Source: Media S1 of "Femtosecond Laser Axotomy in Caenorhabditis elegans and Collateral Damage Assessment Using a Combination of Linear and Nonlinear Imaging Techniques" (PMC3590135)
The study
The authors aim a tightly focused near-infrared femtosecond laser (868 nm) at single motoneuron axons in living L4 C. elegans larvae, immobilised with levamisole on agar pads, and use several kinds of microscopy on one instrument to assess the effect on the axon and on the tissue around it. These thin axons lie between the cuticle and the body wall muscle.

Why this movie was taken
It records a laser procedure on one axon using the two linear imaging methods together. Green is confocal fluorescence (488 nm excitation): GFP in D-type motoneurons, probably strain juIs76 [unc-25::GFP]; tissue autofluorescence can also appear in this channel. Grey is laser-scanned transmitted light, showing the unlabelled tissue, including the cuticle. The two are overlaid in a single panel. The laser is parked on one point of the axon, with exposure set to 200 ms. Frame interval is not stated, and no clock or scale bar is visible in the frames seen.

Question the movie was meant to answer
What, if anything, changes in the labelled axon and in the surrounding tissue, in each channel, when the laser is applied?

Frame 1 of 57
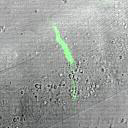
The labelled process is probably the commissural axon of a D-type motoneuron, a GABA-releasing cell that relaxes body wall muscle on one side of the worm while the opposite side contracts. In these neurons the cell body sits in the ventral cord and the commissure runs around the body wall to the dorsal cord, carrying signals and cargo between the two. The unc-25 promoter marks GABA neurons, and its GFP, if soluble, fills the cytoplasm, so the signal reports where intact, filled axon lies in the optical section.

The axon is bright and unswollen along one stretch, then dims abruptly where it meets a cluster of granules and continues, faintly, in line beyond them. This dimming probably means the axon leaves the focal plane or is obscured there; a pre-existing break cannot be excluded, so the faint stretch is the baseline for judging any cut. The granules, seen by transmitted light, may be lipid droplets or other organelles in hypodermis or intestine, and the faint oblique lines may be cuticle or tissue borders.

Neither bubble nor obvious scar is visible, so the tissue looks unshot. The laser pulses will test whether the axon can be severed, and whether GFP loss reflects cutting or mere bleaching, while sparing cuticle and muscle.

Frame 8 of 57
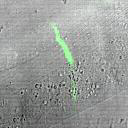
The axon and its surroundings show no response yet: there is no cut, swelling, retraction or bubble, so this interval is probably still baseline. The bright stretch keeps its course and width, and the faint stretch stays in line beyond the granules without fading. That faint stretch is the better test for bleaching, because the bright part may be saturated and could hide a modest loss. Its persistence suggests that the 488 nm imaging light alone is not measurably depleting the GFP, so a later abrupt, local loss would be hard to blame on routine scanning.

The granules hold their positions, as expected if levamisole, which activates acetylcholine receptors on body wall muscle, is keeping the muscle in sustained contraction and the worm still. The thin far tip of the axon fades and returns between frames while the granules stay equally sharp, so this is probably noise in a very weak signal and not movement of axon or tissue. It does not settle whether the dim gap is continuous axon.

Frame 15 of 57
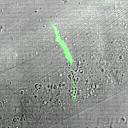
The axon still shows no response to injury: the bright stretch keeps its course and calibre, with no new gap, beading, swollen stump or retraction. Cytoplasmic GFP also persists in the faint stretch beyond the granules. Its thin far tip is harder to see now, but this weak signal varies from frame to frame while the tissue around it stays equally sharp, so chance fluctuation is likelier than the axon pulling back.

The surrounding tissue also looks stable. The granules keep their arrangement and the oblique borders stay continuous, with no expanding bubble to suggest laser-driven cavitation.

Faint curved outlines flank the dim gap, where a weak, diffuse signal remains. They were already there at the start, so they are probably packed organelles or tissue borders and not a response to light. Because the gap neither widens nor refills, it cannot be read as a fresh cut or as recovering bleached GFP.

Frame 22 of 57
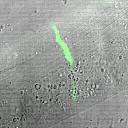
The axon again shows no injury response: its bright stretch keeps its course and calibre up to the granule cluster, with no swollen stump, beading or new break. The thin far tip, hard to see at the last note, is visible again and reaches toward the oblique border. Because this faint signal comes and goes from frame to frame, the axon was probably not retracting; slight focus changes or weak-signal noise explain it better than regrowth or GFP refilling.

The dim gap keeps its length and its weak, diffuse signal. In other laser axotomies, freshly cut ends often pull apart, so a stable gap argues against a cut being made now, although it could still hide an older break or a bleached stretch.

The granules and tissue borders hold their arrangement without a bubble or tear, so neither the axon nor its surroundings show laser damage in this interval.

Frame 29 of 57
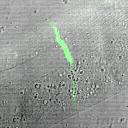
The axon shows no new response at about the movie's midpoint. Its bright stretch still ends at the granule cluster without a swollen stump or beading, and its GFP remains on both sides of the unchanged dim gap. The thin far tip has faded again, but it was visible only a few frames ago, so this repeats the earlier flicker and is not progressive loss of axon.

The gap's persistence makes simple bleaching of an open axon less likely, because soluble GFP should diffuse in from the bright side and refill it, although the unknown frame interval limits this argument. An out-of-focus or obscured stretch, or a break made before the movie began, would each fit.

The granules and tissue borders keep their places, so no lasting cavity or tear has formed. Either the laser has not yet fired on this axon, or any exposure so far left no visible mark.

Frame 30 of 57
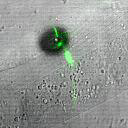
The laser has almost certainly now fired on the bright stretch of axon: within one frame interval a round, dark body with a bright central spot appears across it, most likely a gas bubble bending transmitted light away. In other work, near-infrared pulses ionise and heat tissue at the focus, and the vapour or gas can expand well beyond the target.

The axon's continuous GFP is now broken into a thin remnant, a gap near the bubble's centre, a small isolated spot and the surviving bright stretch. This fits severing, but the bubble could displace axon from focus or distort its fluorescence, and bleaching could add to the loss. The remnant's thinness is uncertain because the dark background alters the overlay.

Nearby granules shift slightly, perhaps pushed by the bubble or by a focus change, so collateral disturbance is likely. The older dim gap lies away from this site and was not the present cut.

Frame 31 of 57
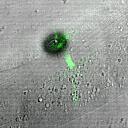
The bubble is already shrinking, its outline losing nearly a third of its area in one frame while staying almost round. Gas is probably dissolving into surrounding fluid as tissue closes the cavity. In culture medium, laser cavitation bubbles last about ten microseconds, whereas residual gas bubbles can last seconds (PMC9643501), so one that survives between scans probably holds gas.

The axon has not regained continuity. The thin remnant beyond the bubble's centre has blurred into a faint patch and the isolated spot has dimmed. GFP leaking from a ruptured axon, displacement out of focus, or light scattered by the bubble could each do this, so severing remains likely but unproven.

The surviving bright stretch and the granules around it move away from the bubble together, by far more than in the previous frame. A shrinking bubble should not push harder, so the shot probably made nearby body wall muscle contract, although delayed yielding of tissue could contribute. Granules change contrast, so tissue also moved in depth. As this happens GFP appears in the older dim gap, joining the bright stretch to the axon among the granules. That gap was therefore probably continuous axon at another depth.

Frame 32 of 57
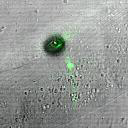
The bubble keeps shrinking, losing nearly a quarter of its outline area, and is now a little oval. Granules on the axon's side do not follow it inward: they still edge slightly away or sideways, so the tissue is not yet relaxing into the space given up. This fits a contraction of nearby muscle that is near its peak, though granules also change contrast, so movement in depth continues.

The surviving axon changes more. Its evenly bright stretch has become a short bright core with dimmer ends, including the end facing the bubble. GFP could be leaking from an opened stump, or the axon could be tilting out of focus; dimming at the far end as well, while tissue moves in depth, favours at least some tilt. The core is not clearly a swollen stump.

The remnant beyond the bubble stays a diffuse patch, with no axon bridging to it. Signal within the bubble has sharpened into a short streak, possibly axon refracted by the bubble, so the earlier blurring there need not mean GFP escaped.

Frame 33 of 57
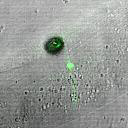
The bubble keeps shrinking: its dark body loses about a fifth of its outline area and its rim sharpens. After the larger drop just after the shot, this slower loss fits residual gas dissolving into tissue fluid.

The axon remnant beyond the bubble has changed most, its diffuse patch fading further toward background. GFP may have spread from ruptured axon and diluted, or the remnant may have left the focal plane. Granules have now nearly stopped moving and change contrast much less than in the last steps, so focus is a weaker explanation here than before, though not excluded.

The surviving axon's bright core stays in place while becoming more compact, with a faint taper toward the bubble. It is therefore not measurably retracting in this interval, and its rounder shape could be an early stump swelling or a tilted stretch crossing focus. No axon visibly bridges the gap, and the streak within the bubble persists, smaller, as expected if refraction shapes it.

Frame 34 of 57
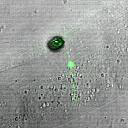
The bubble goes on shrinking at much the same pace as in the previous step, losing nearly another quarter of its outline area, and it is now a small tilted oval. A roughly constant loss of area is what slow dissolution of gas into tissue fluid would give. The oval shape suggests that tissue layers confine it or that part of its edge adheres.

Nearby granules and the surviving axon's bright core shift back, broadly toward the bubble, for the first time since the shot, while granules farther along the body barely move. Muscle that contracted after the shot may be starting to relax, or tissue may be closing into the vacated space; either would carry the axon passively. This is not active regrowth, and retraction is still not evident.

The core stays compact but its taper toward the bubble has faded, so early stump swelling and a focus change both remain possible. No clear axon bridges the gap. The streak within the bubble has broken into weaker patches as the bubble's shape changes, which favours refracted or scattered signal over a fixed axon fragment.

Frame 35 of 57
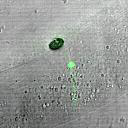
The bubble is still losing gas and flattening as it does so: its short axis shrinks more than its long axis, leaving a tilted oval. Surface tension alone would keep a free bubble round, so surrounding tissue layers, perhaps cuticle and muscle, are probably squeezing it or holding its edges. Its bright centre has broken up into dim, mottled signal, again as expected if a changing gas surface is redirecting light, so GFP inside its outline is poor evidence for surviving axon.

The surviving axon's bright core stays in place and looks slightly rounder, while nearby granules barely move. Tissue closure is therefore more local than in the last interval, and the axon end is neither retracting nor being drawn in measurably. The rounding could be a sealing, swollen stump, but a tilted axon crossing focus would look similar. No axon bridges to the bubble, whereas the faint stretch among the granules persists, so GFP has not been lost along the whole axon.

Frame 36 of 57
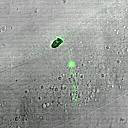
The bubble is still collapsing, now unevenly: it loses more than half its outline area, yet its upper edge barely moves and one end turns angular and blunt. A gas surface free to move would round up, so the bubble is probably caught on stiffer tissue at that end, perhaps at a cuticle or muscle boundary, while gas dissolves and tissue closes in elsewhere. The brighter rim could come from its steeper surface or a small focus shift.

The surviving axon's core becomes broader, softer and slightly paler without changing place, and the granules around it are also still, so the final collapse is no longer pulling on this tissue. Broadening could be a swelling stump, but simultaneous paling fits defocus at least as well. GFP still links the core to the stretch among the granules, across what was the dim gap before the shot. That favours continuous axon at another depth over a pre-existing break, although blurred light from the core could contribute. No axon visibly bridges toward the bubble, so severing there remains likely but unproven.

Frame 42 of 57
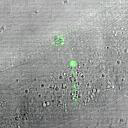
The bubble loses its last gas within one frame of the previous view, and the site then stays stable. This abrupt end fits surface tension driving out the last gas, since smaller bubbles dissolve faster (PMC9643501). No open cavity or tear remains, but a small scar does: fine dark and bright mottling in transmitted light, with a patch in the GFP channel over it. Because the patch outlasts the gas surface, refraction alone cannot explain it. It could be autofluorescence from laser-altered tissue, a surviving axon fragment or leaked GFP, though free GFP should spread away.

The surviving axon's core stays round and bright, moving only about as far as nearby granules, so it is not retracting. Its persistent roundness makes a sealed, swollen stump more plausible, but a tilted axon could look similar. Signal from the core into the granules persists without clear strengthening, consistent with intact axon there. No axon bridges to the patch, so loss of continuity outlasts the bubble's distortion, which strengthens the case for severing.

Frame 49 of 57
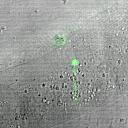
The cut axon shows no sign of rejoining or of further retraction, while the tissue around it creeps back toward where it lay before the shot. The GFP-filled core drifts with nearby granules by a similar amount, so it is being carried and is not growing. Tissue across the oblique border hardly moves, which makes this a local recoil and not a shift of the whole worm. In a companion recording from the same study, tissue beside a cut made without a visible bubble also shifts and then returns, described there as muscle contraction and relaxation. Slow relaxation of nearby muscle is therefore a likely cause here, with elastic recovery as the alternative. The core becomes slightly more compact, which argues against progressive swelling, although it could still be a sealed stump. Its link into the granules persists.

The patch at the laser site becomes somewhat broader and more diffuse, and its bright flecks weaken. Slow spread of leaked GFP is possible, but granules change contrast over the same frames, so a changing depth is at least as likely. Soluble GFP should have dispersed quickly, so the patch's persistence favours autofluorescent, laser-altered tissue or trapped axon debris. Mottling remains there in transmitted light; no bubble returns and no tear opens.

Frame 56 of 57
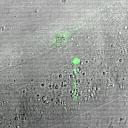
The axon remains disconnected near the end of the recording, and the patch at the laser site has lengthened along the tissue grain. It draws out into an oval, then sends a faint extension past its former edge, away from the surviving axon and roughly parallel to an oblique tissue border. This comes in steps, over the same frames in which that border sharpens beside the patch. Tissue moving into focus as it recoils could therefore be revealing fluorescence that was already there, at another depth, although leaked GFP or laser-altered, autofluorescent material spreading along a tissue layer is also possible.

The surviving axon's core and nearby granules keep returning toward their positions before the shot, the core moving slightly more sideways, so there is no clear growth or retraction of its own. The core widens slightly, which fits a sealed stump, though defocus could also contribute. GFP persists below it among the granules and no bridge reaches the patch. Severing is thus the likeliest reading, but only recovery or function over hours could exclude a bleached or displaced axon.

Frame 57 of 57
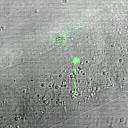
The axon stays disconnected in this last frame: its rounded end keeps its place and size beside the same granules, GFP still links it to the stretch among them, and no bridge reaches the laser site.

The patch at the laser site now tapers faintly at both ends, along the line of an oblique tissue border next to it. Leaked GFP or autofluorescent, laser-altered material may be lying along this layer, perhaps where cuticle, hypodermis or muscle meet. The second taper is new only in this frame and very weak, while the border and granules look as they did one frame earlier. It therefore needs no focus shift and could be a passing fluctuation, so it is poor evidence that damage is still spreading.

Overall, the laser produced a short-lived bubble, a local tissue displacement that has largely recovered near the axon, a lasting loss of axon continuity, and a persistent fluorescent mark that is also mottled in transmitted light, without a visible open tear. Severing with limited local collateral damage is the likeliest outcome, but this recording cannot show whether the axon later regrows or whether muscle control is lost.

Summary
D-type motoneurons release GABA to relax body wall muscle, and their commissures link the ventral and dorsal cords. GFP fills the axon, so it shows where intact axon lies in focus. From frames 1 to 29 the axon and tissue are stable, apart from a dim gap among granules and a flickering faint tip. At frame 30 a bubble appears across the bright stretch, most likely because near-infrared pulses ionised and heated the focus, and GFP continuity is lost. Nearby tissue and axon are displaced away most at frames 31 to 33, when the bubble is already shrinking, then creep back to frame 57; muscle contraction and slow relaxation probably contribute. The dim gap fills with GFP signal at frame 31, as tissue moves in depth, so it was probably continuous axon. After its first fast loss the bubble shrinks at a fairly steady rate, as gas probably dissolves, and is gone at frame 37. The surviving axon ends in a rounded, GFP-filled core that moves with its surroundings. A diffuse fluorescent patch and fine mottling in transmitted light stay at the laser site to frame 57. The frame interval is unknown, so these stages cannot be put in seconds.

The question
Partly answered. In the GFP channel, a continuous bright stretch (frame 29) is interrupted at frame 30; by frame 57 a rounded end remains, no bridge reaches the laser site, and a new diffuse patch marks it. In transmitted light, a bubble appears and collapses (frames 30 to 37), granules shift away and partly return, and a small mottled scar remains without a cavity or visible tear. Severing with local collateral damage is the likeliest reading. The movie cannot exclude bleaching or displacement out of focus, cannot tell leaked GFP from autofluorescence, and cannot show injury finer than its resolution or a later functional loss.

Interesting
First, the tissue moves farthest after the bubble has begun to shrink, and returns slowly after it has gone. A companion recording, cut without a visible bubble, shows a similar shift and return, described as muscle contraction and relaxation. Muscle response is likely but not shown here, since tissue could also yield and recover passively. A muscle calcium reporter during the shot would test this.

Second, the surviving end becomes round without clear retraction, and axon label is lost on both sides of the laser site, over about the bubble's largest extent. The end may be a resealed, swollen stump and the lost stretch ruptured axon, or both may be tilted or displaced out of focus. Loss of signal is clear, its cause is not. Z-stacks with membrane and calcium reporters, followed over hours, would separate these.

Third, the bubble collapses into a tilted, angular shape, and the later patch stretches roughly along the same oblique direction as a nearby tissue border. Tissue layers may guide both gas and damage. The alignment is fairly clear, guidance is a guess. Shots in unlabelled worms, with spectral imaging and labelled muscle or hypodermis, would test it and show whether the patch is autofluorescence.

